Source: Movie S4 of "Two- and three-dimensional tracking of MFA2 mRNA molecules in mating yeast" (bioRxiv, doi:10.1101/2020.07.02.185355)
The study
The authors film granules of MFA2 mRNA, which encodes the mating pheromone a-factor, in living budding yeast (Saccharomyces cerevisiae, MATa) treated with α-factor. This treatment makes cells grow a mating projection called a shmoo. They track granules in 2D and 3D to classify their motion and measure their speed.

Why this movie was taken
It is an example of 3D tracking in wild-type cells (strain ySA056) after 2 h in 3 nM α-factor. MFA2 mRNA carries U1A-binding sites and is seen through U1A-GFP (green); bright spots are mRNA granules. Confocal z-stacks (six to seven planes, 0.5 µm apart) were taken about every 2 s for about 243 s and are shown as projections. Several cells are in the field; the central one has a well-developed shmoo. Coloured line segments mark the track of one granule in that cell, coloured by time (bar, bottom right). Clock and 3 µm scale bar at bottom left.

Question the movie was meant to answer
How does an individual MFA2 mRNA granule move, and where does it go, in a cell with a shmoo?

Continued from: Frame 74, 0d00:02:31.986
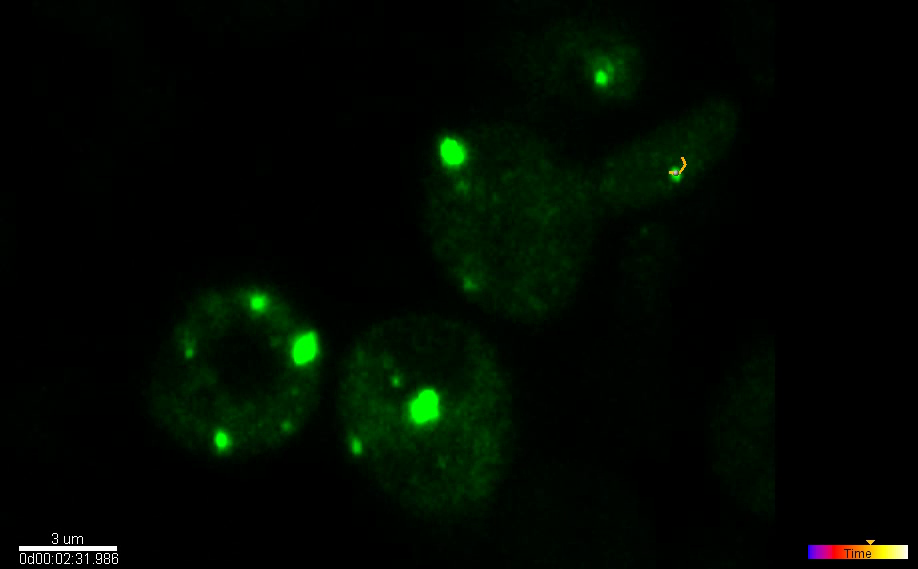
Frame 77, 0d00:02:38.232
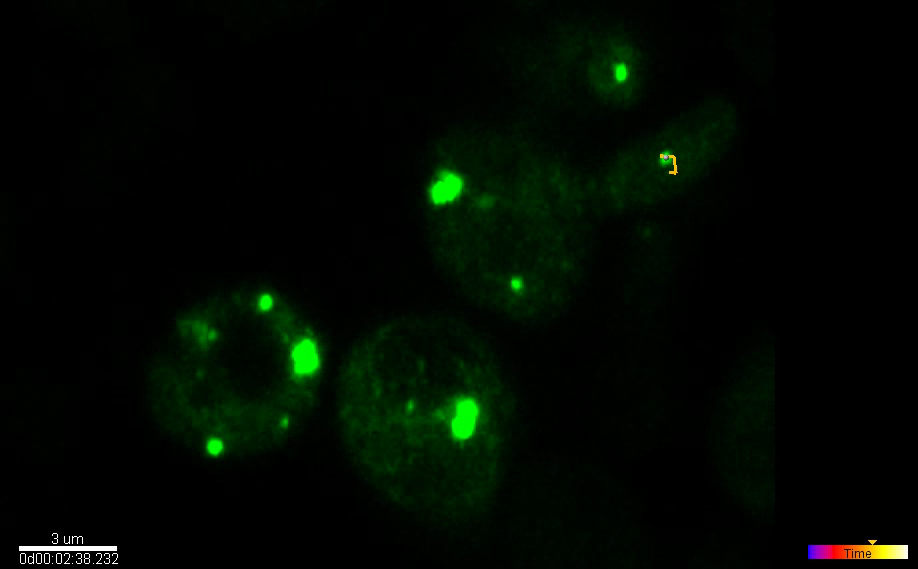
The tracked MFA2 granule crosses the shmoo again, with almost no net progress along it. It moves about 0.5 µm by 154 s, mostly across the projection and slightly tipward, steps about 0.4 µm neckward by 156 s, then shifts only about 0.2 µm by 158 s. Speeds fall from roughly 0.25 to below 0.1 µm/s, and the granule ends about 2.6 µm from the tip. Abrupt turns without axial gain again fit confined diffusion, perhaps with weak rebinding, better than myosin transport along shmoo actin.

In the cell body, the large granule travels about 1 µm along the periphery, then becomes double-lobed. The small one fades, and a sharp spot appears about 1.4 µm away by 158 s, probably the same granule returning in depth.

The lower cell's large assembly spreads into lobes, compacts and elongates again while moving about 1.2 µm. Mobile granules overlapping, or one caught in successive planes, could explain this. The round cell's upper granule becomes haze, then sharpens nearly in place, favouring depth movement over disassembly.

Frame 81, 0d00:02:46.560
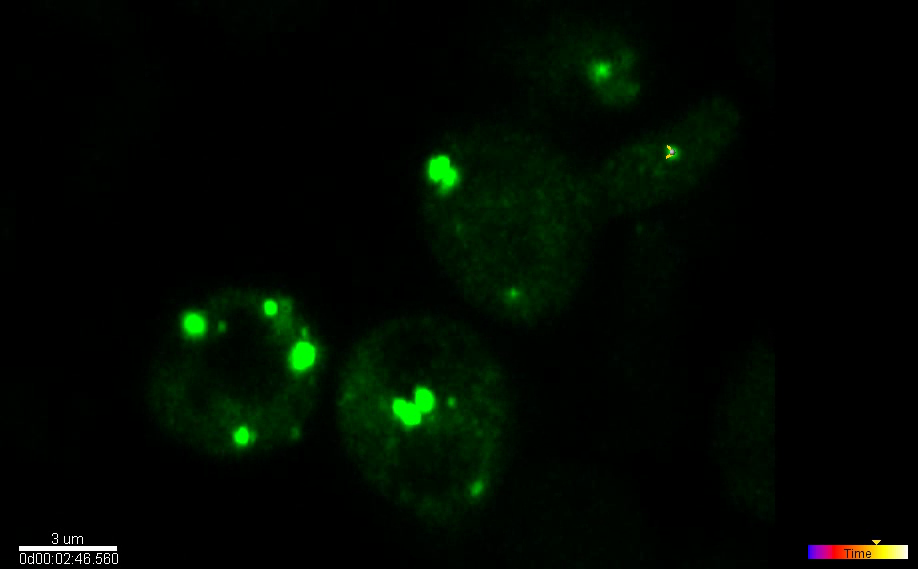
The tracked MFA2 granule slows again inside the shmoo after one more bend. It moves about 0.3 µm tipward, crosses about as far toward one side by 162 s, then partly reverses and nearly stops. Its speed falls from roughly 0.15 to below 0.05 µm/s, and it ends about 2.5 µm from the tip. Net gain is only about 0.3 µm within territory it has visited before, so confined diffusion or loose rebinding still explains it better than motor transport.

In the cell body, the large granule slides about 0.6 µm along the periphery and alternates between lobed and compact. The small one doubles, vanishes by 164 s, then a dim spot reappears nearby, probably returning in depth.

The lower cell's large assembly travels about 1.5 µm inward, then opens into three lobes, so it may be several clustered granules, though one moving granule caught in successive planes remains possible. In the round cell, the left granule sharpens from haze within 2 s, too abrupt for likely assembly, while the lower one moves about 0.9 µm and the largest stays fixed.

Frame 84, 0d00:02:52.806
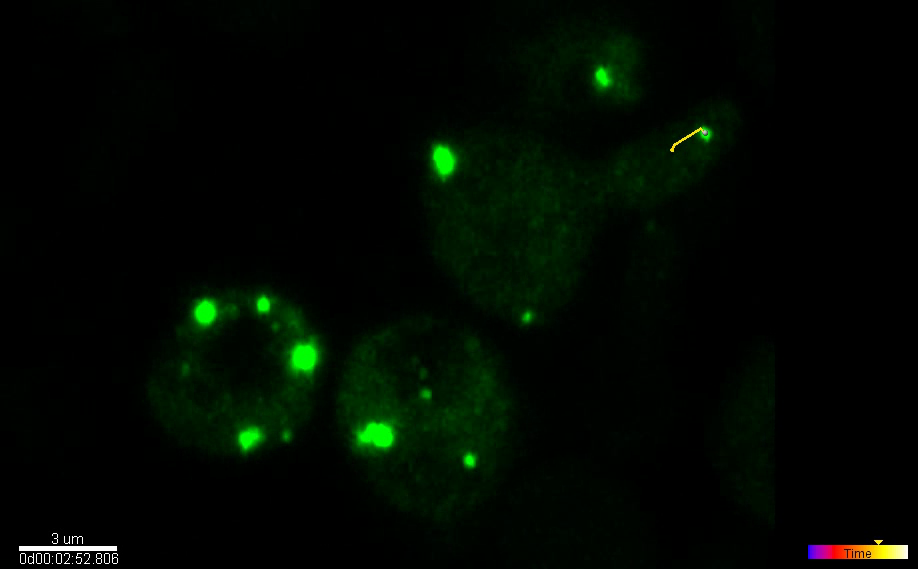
The tracked MFA2 granule makes a fast tipward jump along the shmoo axis. After shifting only about 0.2 µm by 168 s, it advances about 1 µm by 170 s (near 0.5 µm/s, its fastest step so far), then slows to below 0.1 µm/s, ending roughly 1.3 µm from the tip, near or beyond its earlier closest approach. The direction and stop would suit a brief myosin run along actin followed by capture. However, one step cannot establish directed transport, and small granules in the cell body have moved as fast without a lasting direction. The granule is therefore not permanently confined to the mid-shmoo territory it had been revisiting.

In the cell body, the large granule compacts while remaining peripheral. The small one briefly appears double, then sits about 0.8 µm closer to the cell edge.

The lower cell's assembly compacts, shows a separate bead at 170 s, then elongates, travelling about 1.5 µm toward the periphery. Reversible clustering fits better than permanent fusion. The round cell's largest granule stays fixed.

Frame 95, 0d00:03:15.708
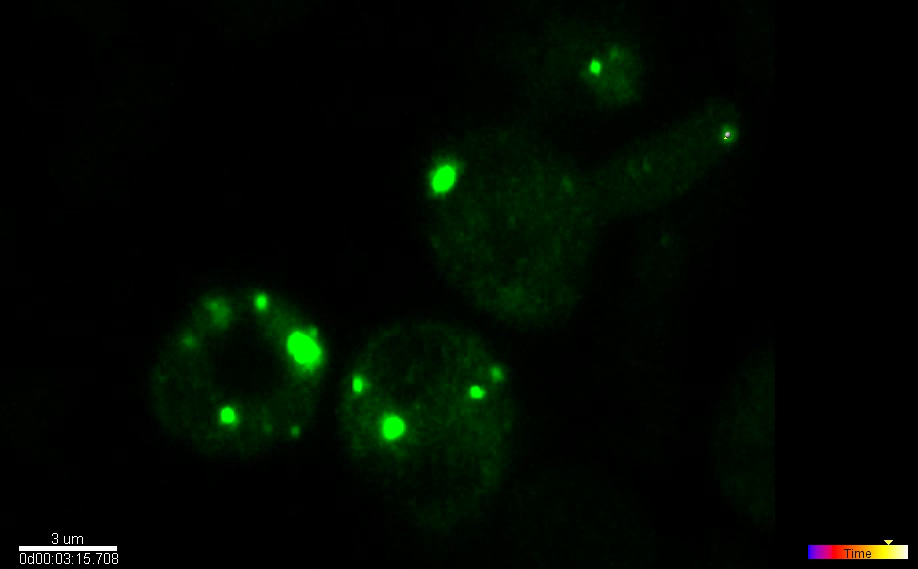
The tracked MFA2 granule goes deeper into the shmoo and is held beside its tip. After its fast jump it swings about 0.4 µm sideways and neckward by 175 s, then advances about 0.5–0.6 µm by 177 s (near 0.3 µm/s), passing its previous closest point. It slips slightly back, then reaches its new site by 187 s. It stays there within roughly 0.2 µm to 195 s, about 1 µm from the tip and close to the cortex. The approach is a second quick step followed by slow, reversing adjustment, so it looks less like a continuous motor run than arrival followed by capture. Actin, polarized membrane or crowding could hold it; earlier holds nearby proved temporary.

In the cell body, the large granule stays peripheral, while the small one comes and goes, briefly sharp at the edge at 194 s, probably as it moves in depth.

The lower cell's lobed assembly becomes one compact granule as a smaller one appears nearer the round cell and lingers; shedding is possible, but no link between them is visible. The round cell's largest granule broadens and elongates with a small bead touching it, so overlap or joining could explain its enlargement.

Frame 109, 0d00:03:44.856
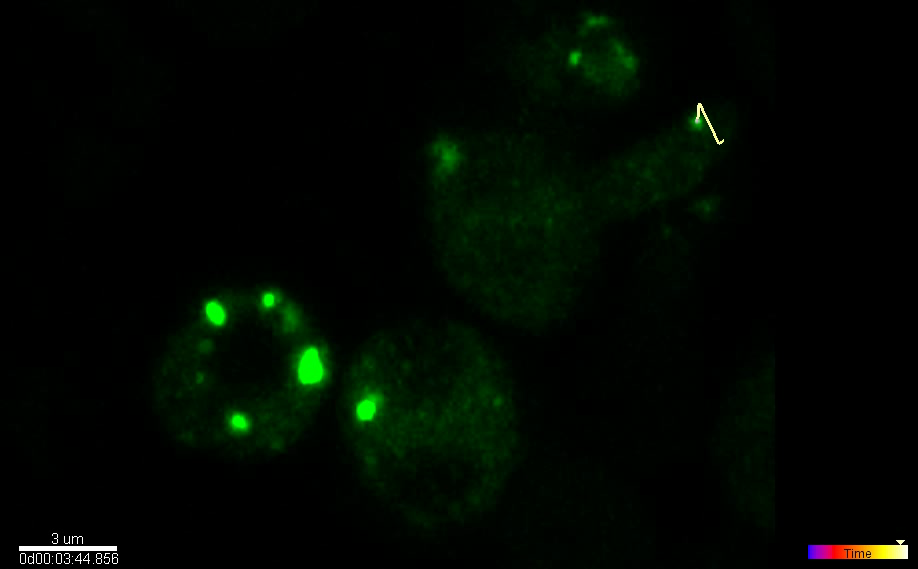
The tracked MFA2 granule escapes its hold near the shmoo tip. It stays within about 0.2 µm until 206 s, slips roughly 0.4 µm neckward by 214 s, then crosses about 1.1 µm to the opposite side, mostly between 219 and 225 s. It ends near 1.2 µm from the tip. The plotted track overshoots the visible spot by about half a micrometre at 223 s, so the sharp turn drawn there is doubtful. The capture I proposed therefore lasted around 20 s and gave way to a largely transverse excursion. Weak, reversible tethering with diffusion between dwells fits this better than firm anchoring or axial myosin transport, though a short run on a differently oriented actin cable is possible.

In the central cell body, the large granule fades to haze by 210 s. The lower cell loses all its compact granules by then, yet one returns fully bright at 223 s, too abruptly for likely reassembly. The round cell's left granule is also hazy, and sharpens again around 220 s. Near-simultaneous fading and return in separate cells suggests a shared focus shift as well as granule movement in depth. The round cell's largest granule stays bright at the periphery.

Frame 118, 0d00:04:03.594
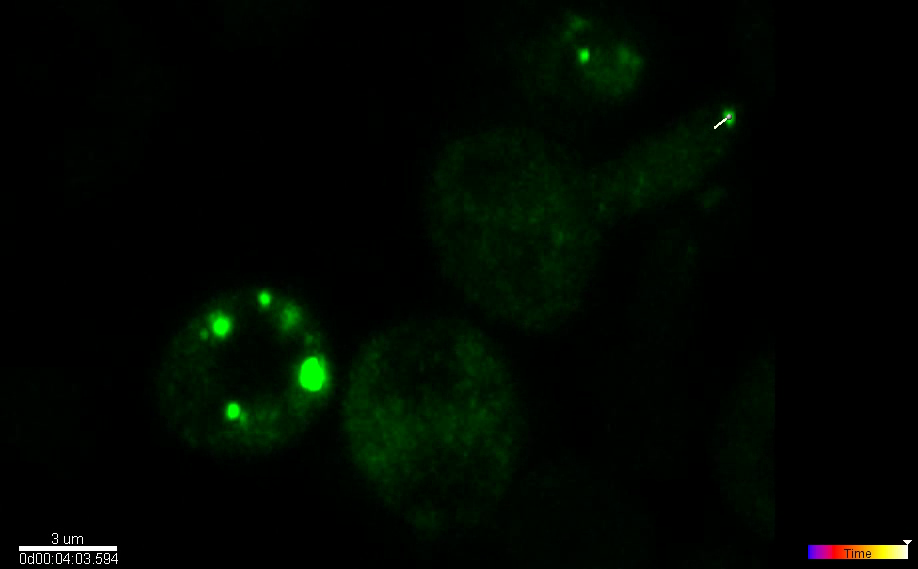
The tracked MFA2 granule ends the movie at its closest approach to the shmoo tip, about 0.4 µm away. It recrosses toward the middle of the shmoo by 231 s, hesitates until about 237 s, then advances roughly 0.4 µm by 239 s (near 0.2 µm/s) and barely moves afterward. Over four minutes it has gained some 3.6 µm, but through runs, dwells, retreats and crossings. The granule can therefore reach the growth site without continuous transport: intermittent myosin runs on actin, or diffusion with reversible capture, could each produce this path. The last dwell is too short to show anchoring, and neither translation nor a-factor release is visible.

In the cell body, the large granule sharpens briefly at 227 s, then is gone by 231 s. The lower cell's granule moves about 1 µm, vanishes within 2 s, returns smaller at the periphery by 237 s and disappears again. Depth movement is likelier than such rapid disassembly; as the round cell's granules stay bright, a shared focus change is not the whole explanation.

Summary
In MATa cells, α-factor signalling through Ste2 and a MAP kinase cascade polarizes Cdc42 and actin and drives shmoo growth. Here U1A-GFP reports where MFA2 mRNA granules go within an already formed shmoo. The tracked granule started just inside the neck and advanced about 2 µm tipward by 15 s in an almost straight line. It then wandered 1.2–2 µm short of the tip until 44 s, retreated in jumps at about 50 and 71–77 s, and spent until about 168 s moving back and forth mid-shmoo. A 1 µm jump by 170 s brought it near the tip. It dwelled about 1 µm from the tip from about 187 to 206 s, left, crossed the shmoo, and returned to about 0.4 µm from the tip by 243 s. Large granules in the cell bodies repeatedly touched, separated and moved in depth, while the round cell's largest granule stayed nearly fixed. Local translation at the tip could supply a-factor toward a partner, but neither translation nor secretion was visible.

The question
The movie answers partly. This granule moves intermittently: steps up to about 0.5 µm/s, dwells, retreats and transverse crossings. It goes to the shmoo tip, gaining about 3.6 µm, as the frames at 0 and 243.6 s show. The 79, 125 and 167 s frames show it held back mid-shmoo, so the path was neither continuous nor irreversible. The first 15 s is the best candidate for a myosin run: successive steps agree in direction, and randomizing step directions along and across the shmoo rarely gives so straight a stretch. Afterward successive steps carry no memory, and over the whole track sideways spread levels off near the tube's width, as expected of diffusion in a narrow tube, perhaps with weak capture. The single fast step at 170 s cannot be assigned to either. The study's *myo4*Δ example fits a role for Myo4, since five persistent granules shift less than about 0.5 µm in 27 s, but that is one cell filmed briefly. With 2 s sampling, coarse depth resolution, no actin label and one tracked granule, the movie cannot identify the mechanism or show that the tip is a stable endpoint.

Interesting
1. The tracked granule never returned to the cell body, despite several retreats toward the neck. The neck might retain granules, for example through septins or cortical ER. I have low confidence from one granule: a four-minute diffusive path could do this too. Tracking many granules with inert particles of similar size, in septin and actin mutants, would test it.

2. Large granules differ in mobility more clearly than in size. The central and lower cells also showed granules or clusters up to about 1.2 µm across, as large as the round cell's, but theirs roamed while the round cell's largest stayed nearly fixed beside a probable vacuole. Docking there, or the state of that shmooless cell, might explain it. The contrast in mobility is clear; the sizes are inflated by saturated display. Vacuole, viability and pheromone-reporter markers, with unsaturated imaging, would separate these.

3. Granules in the lower cell and cell body touched or overlapped, then parted, suggesting assemblies that resist fusion. I have moderate confidence in the close encounters but low in true contact, because projections superimpose granules and moving ones can appear twice. Faster volumetric imaging with photoconverted granules and a P-body marker would test contact and exchange.

